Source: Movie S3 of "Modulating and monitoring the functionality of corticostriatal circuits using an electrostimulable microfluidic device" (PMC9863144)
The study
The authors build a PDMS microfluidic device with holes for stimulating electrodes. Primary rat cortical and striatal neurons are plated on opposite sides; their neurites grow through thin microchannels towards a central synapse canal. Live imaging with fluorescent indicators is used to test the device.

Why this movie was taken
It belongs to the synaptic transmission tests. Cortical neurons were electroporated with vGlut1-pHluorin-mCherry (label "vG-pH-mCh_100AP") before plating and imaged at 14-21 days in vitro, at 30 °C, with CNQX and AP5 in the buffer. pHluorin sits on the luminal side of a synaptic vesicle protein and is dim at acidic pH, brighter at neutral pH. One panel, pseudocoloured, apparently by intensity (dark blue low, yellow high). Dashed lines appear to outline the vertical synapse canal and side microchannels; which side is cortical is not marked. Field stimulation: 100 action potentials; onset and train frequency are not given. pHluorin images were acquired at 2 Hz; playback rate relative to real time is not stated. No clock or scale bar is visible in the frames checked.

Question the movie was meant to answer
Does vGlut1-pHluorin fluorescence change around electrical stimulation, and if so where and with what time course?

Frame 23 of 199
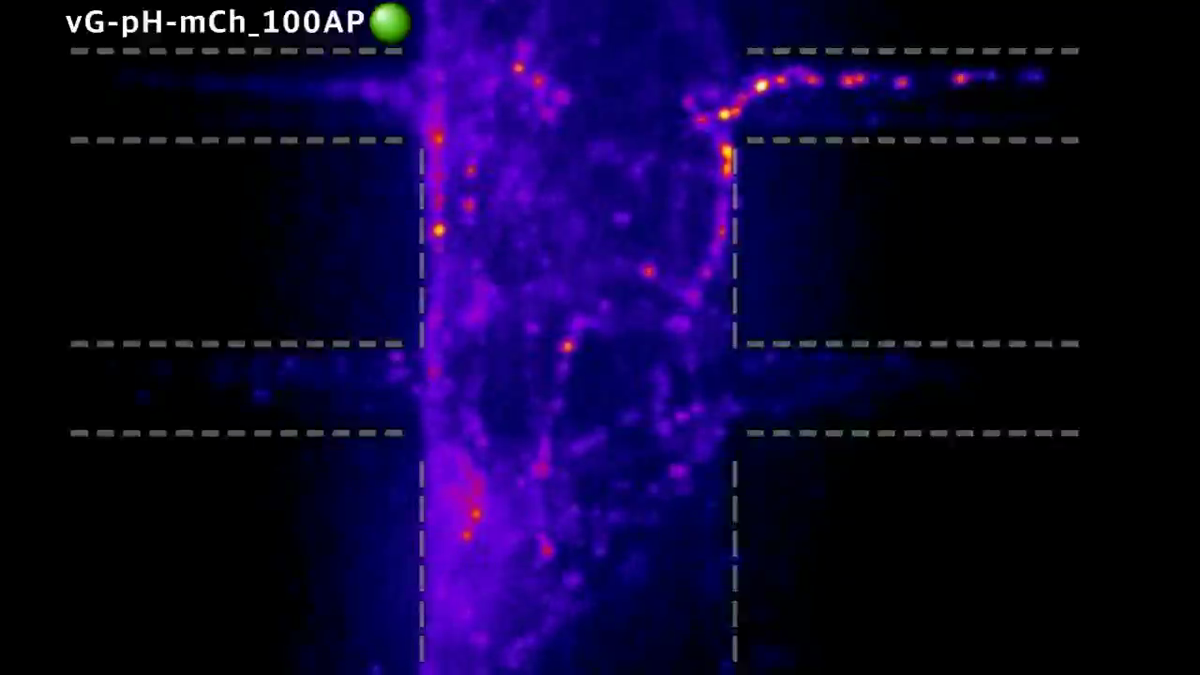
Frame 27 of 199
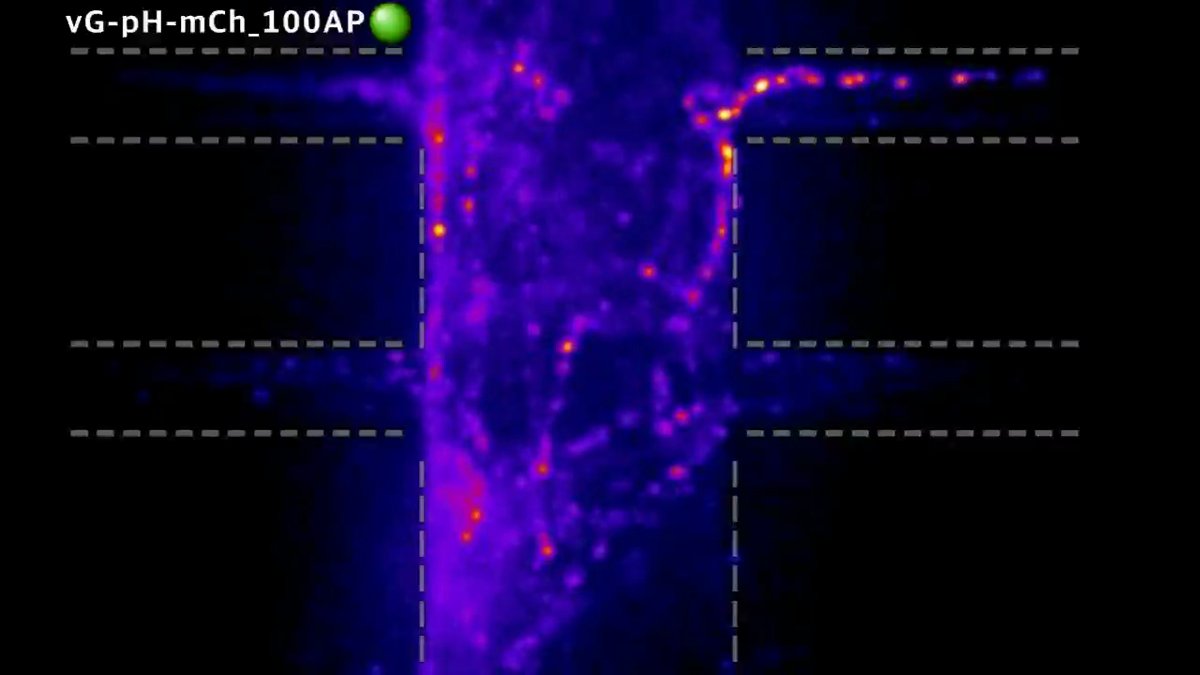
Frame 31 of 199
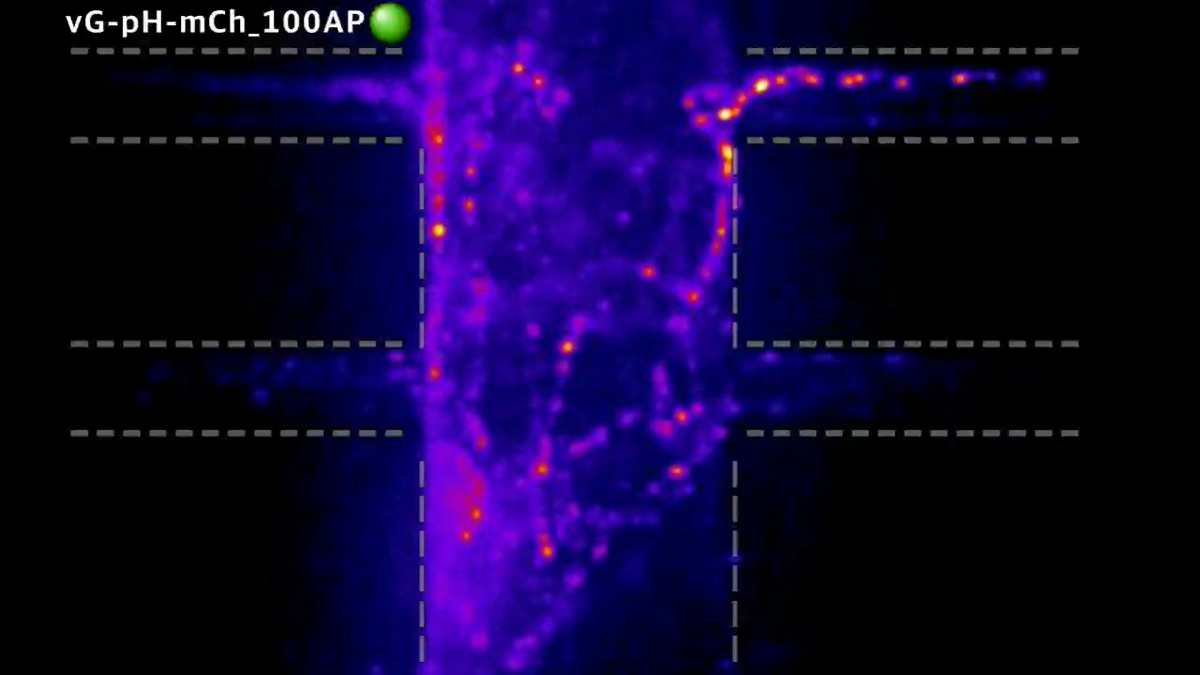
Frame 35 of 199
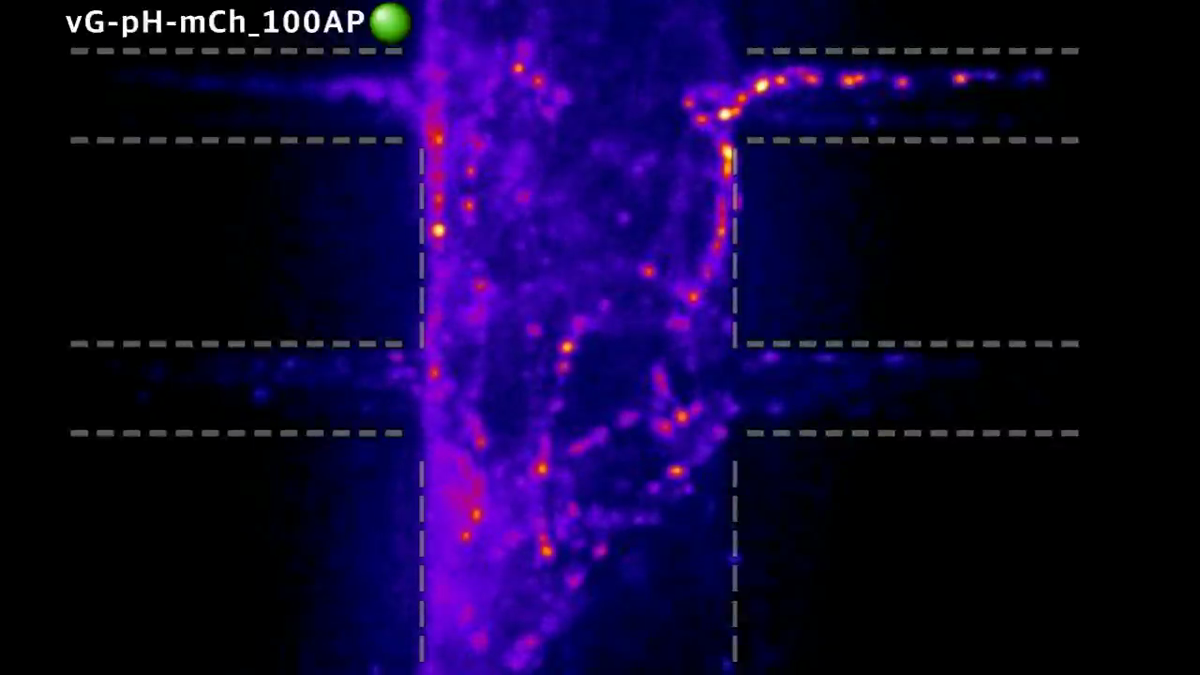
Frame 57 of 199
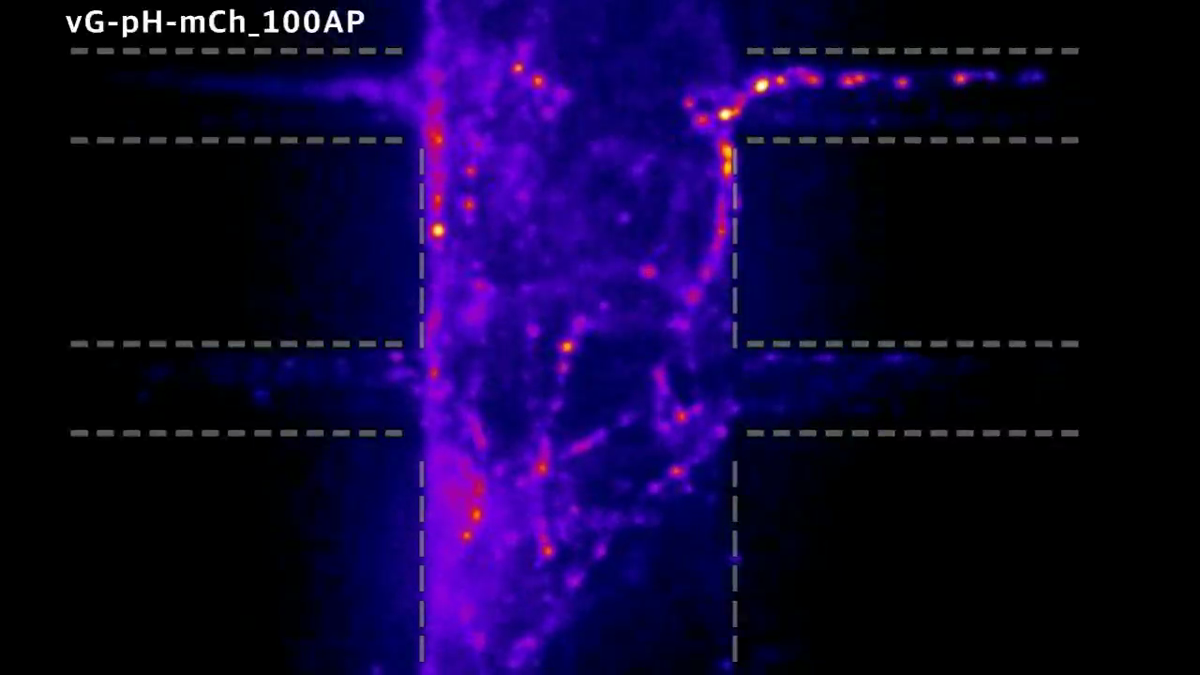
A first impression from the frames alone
The climb is straighter than the later decay predicts, so retrieval may be held back or release may speed up during the train. Seen: vGlut1-pHluorin rises almost in a straight line from frame 21 to about frame 40, turns sharply, then decays with a time constant of about 12 s (assuming 2 Hz frames). Inference: if vesicles fused at a constant rate while retrieval and requenching ran at that same 12 s pace throughout, a 10 s climb should bend, with its final slope a little under half the initial one. A straight climb suggests that retrieval or reacidification lags during firing, or that fusion accelerates (facilitation, pool recruitment) and offsets retrieval. Established: pHluorin signal is the net of exocytosis and requenching, and retrieval can lag behind fusion. The pseudocolour scale could also straighten or bend the curve.

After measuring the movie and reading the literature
Near-straight vesicle-release signal rise during nerve stimulation
In one recording, the averaged vesicle-fusion signal of 81 nerve endings climbs straighter during a roughly 10-second stimulus than steady release with immediate recovery predicts, but a delay in dimming, slower recovery or rising release could each cause it, and the tests that separate them were not done.

The tests that would name a cause, bafilomycin, acid pulses and raw data, are missing here. What can be judged is the shape of one averaged trace from one movie.

When a bouton fires, vesicles fuse and vGlut1-pHluorin brightens; as vesicles are retrieved and reacidified it dims. The first reader saw a climb straighter than the decay predicts. In the average of 81 boutons that holds: the second half of the climb has 0.95 of the slope of the first, where steady release with immediate exponential dimming gives 0.66-0.69. Resampling spatial clusters leaves 0.81-1.11, and simulated colour coding does not create the effect.

The claim is narrower than it looks. Only 48 of 81 boutons individually exceed the prediction, when 30-48 would by noise alone. Lower-canal boutons are straightest (1.16; 23 of 32 above), whereas left-edge (11 of 22) and upper-right boutons (10 of 18) are compatible with the simple model; narrower windows reduce the ratio to 0.93 and 0.83, with bouton intervals that include the prediction. Video coding changes at onset and near frame 51 and was not simulated.

The cause is untested. Retrieval cut to 0.12-0.17 of its later rate and a release ramp of 61-64% fit equally well. A plainer cause contributes if acidification takes about 4 s, as modelled in PMC4117485: dimming then needs two steps, the predicted ratio is 0.77, and the shallow start of the decay is reproduced. Four seconds also fits best among 1-8 s. But 0.77 remains below 0.95 (P about 0.002-0.006), the model loses in the lower canal, and others hold acidification to be much faster, in which case it explains little (0.68 at 1 s).

The same laboratory, in other preparations, finds endocytosis during 300-AP trains and exocytosis that slows with a 35 s time constant; the first speaks against fully halted retrieval, the second against accelerating release. Activity-dependent retrieval is established.

The source paper plots the rise in Fig. 5C, and a similar one in Fig. 5K, but measures only peak and decay; Fig. 5I has no such climb and the 300 AP trace bends. The other two movies are calcium recordings.

Verdict: a modest departure of the average from the simplest model, uneven across boutons, with several known candidate causes that this movie cannot separate.

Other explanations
1. Retrieval suppressed during firing, about 25% as main cause. For: fitted retrieval is 0.12-0.17 of its later rate, near 0 in the lower canal. Against: a release ramp fits equally well; same-lab bafilomycin data show endocytosis during a 300-AP train (0.20 of the NH4Cl pool), though not resolved for the first 10 s.
2. Release accelerates, about 20%. For: a 61-76% ramp fits about as well as rival 1; the slope change at the end of the train is 1.33 (1.03-1.63) times the initial slope, but sudden onset of retrieval would give the same. Against: same-lab exocytosis under bafilomycin slows with tau 34.6 s at 10 Hz, in another preparation and reporter.
3. Inter-frame video coding or display mapping accounts for most of the excess, about 20%. Spatial colour coding is excluded by simulation; these are not.
4. No real excess over the one-step model, about 15%. For: 48 of 81 boutons against 30-48 expected, upper-right boutons and narrow windows. Against: the cluster bootstrap of the average.
These overlap and need not add to one.

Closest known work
Nearest: PMC13188822 (opened): same laboratory, vGlut1-pHluorin, 10 Hz, imaged at 2 Hz, post-train tau 13.65 s at 100 AP, and endocytosis during a 300-AP train measured with bafilomycin. It has the control this movie lacks; it does not analyse straightness at 100 AP. What is left as new is only the shape measurement in corticostriatal canal boutons of one movie, without a mechanism.
PMC4117485 (opened): models constant exocytosis with first-order endocytosis (17 s) and reacidification (4 s, from literature), i.e. the two-step rival; its own measured reacidification is 9-23 s, contrary to earlier work.
PMC3728620 (opened): at 30 C post-burst endocytosis accelerates for early action potentials and then slows with train length; measured after trains.
PMC7962241 (opened): same laboratory, exocytosis under bafilomycin, tau 34.6 s at 10 Hz.
PMC8752090 (opened): holds that reacidification is much faster than >10 s endocytosis, against the two-step account.
PMC5959719 (opened): single vGlut1-pHluorin vesicles dwell before dimming.
PMC6031744 (opened): review; delayed slow retrieval after strong stimulation at retinal bipolar terminals.

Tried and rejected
Spatial colour-table and chroma distortion as the cause (simulated, rejected). Duplicated frames (none). Brightness strata: 1.02, 1.29, 0.84, 0.86 from dim to bright, so no steady trend, but the brighter two are nearer the prediction. Single-bouton ratios: quartiles 0.49-1.78, too noisy, and the count is at the edge of chance. Calcium movies cannot test it. Green dot as train marker rejected. Curvature from Fig. 5C abandoned for resolution. One attempt to compare all movies ran out of memory and was repeated frame by frame.

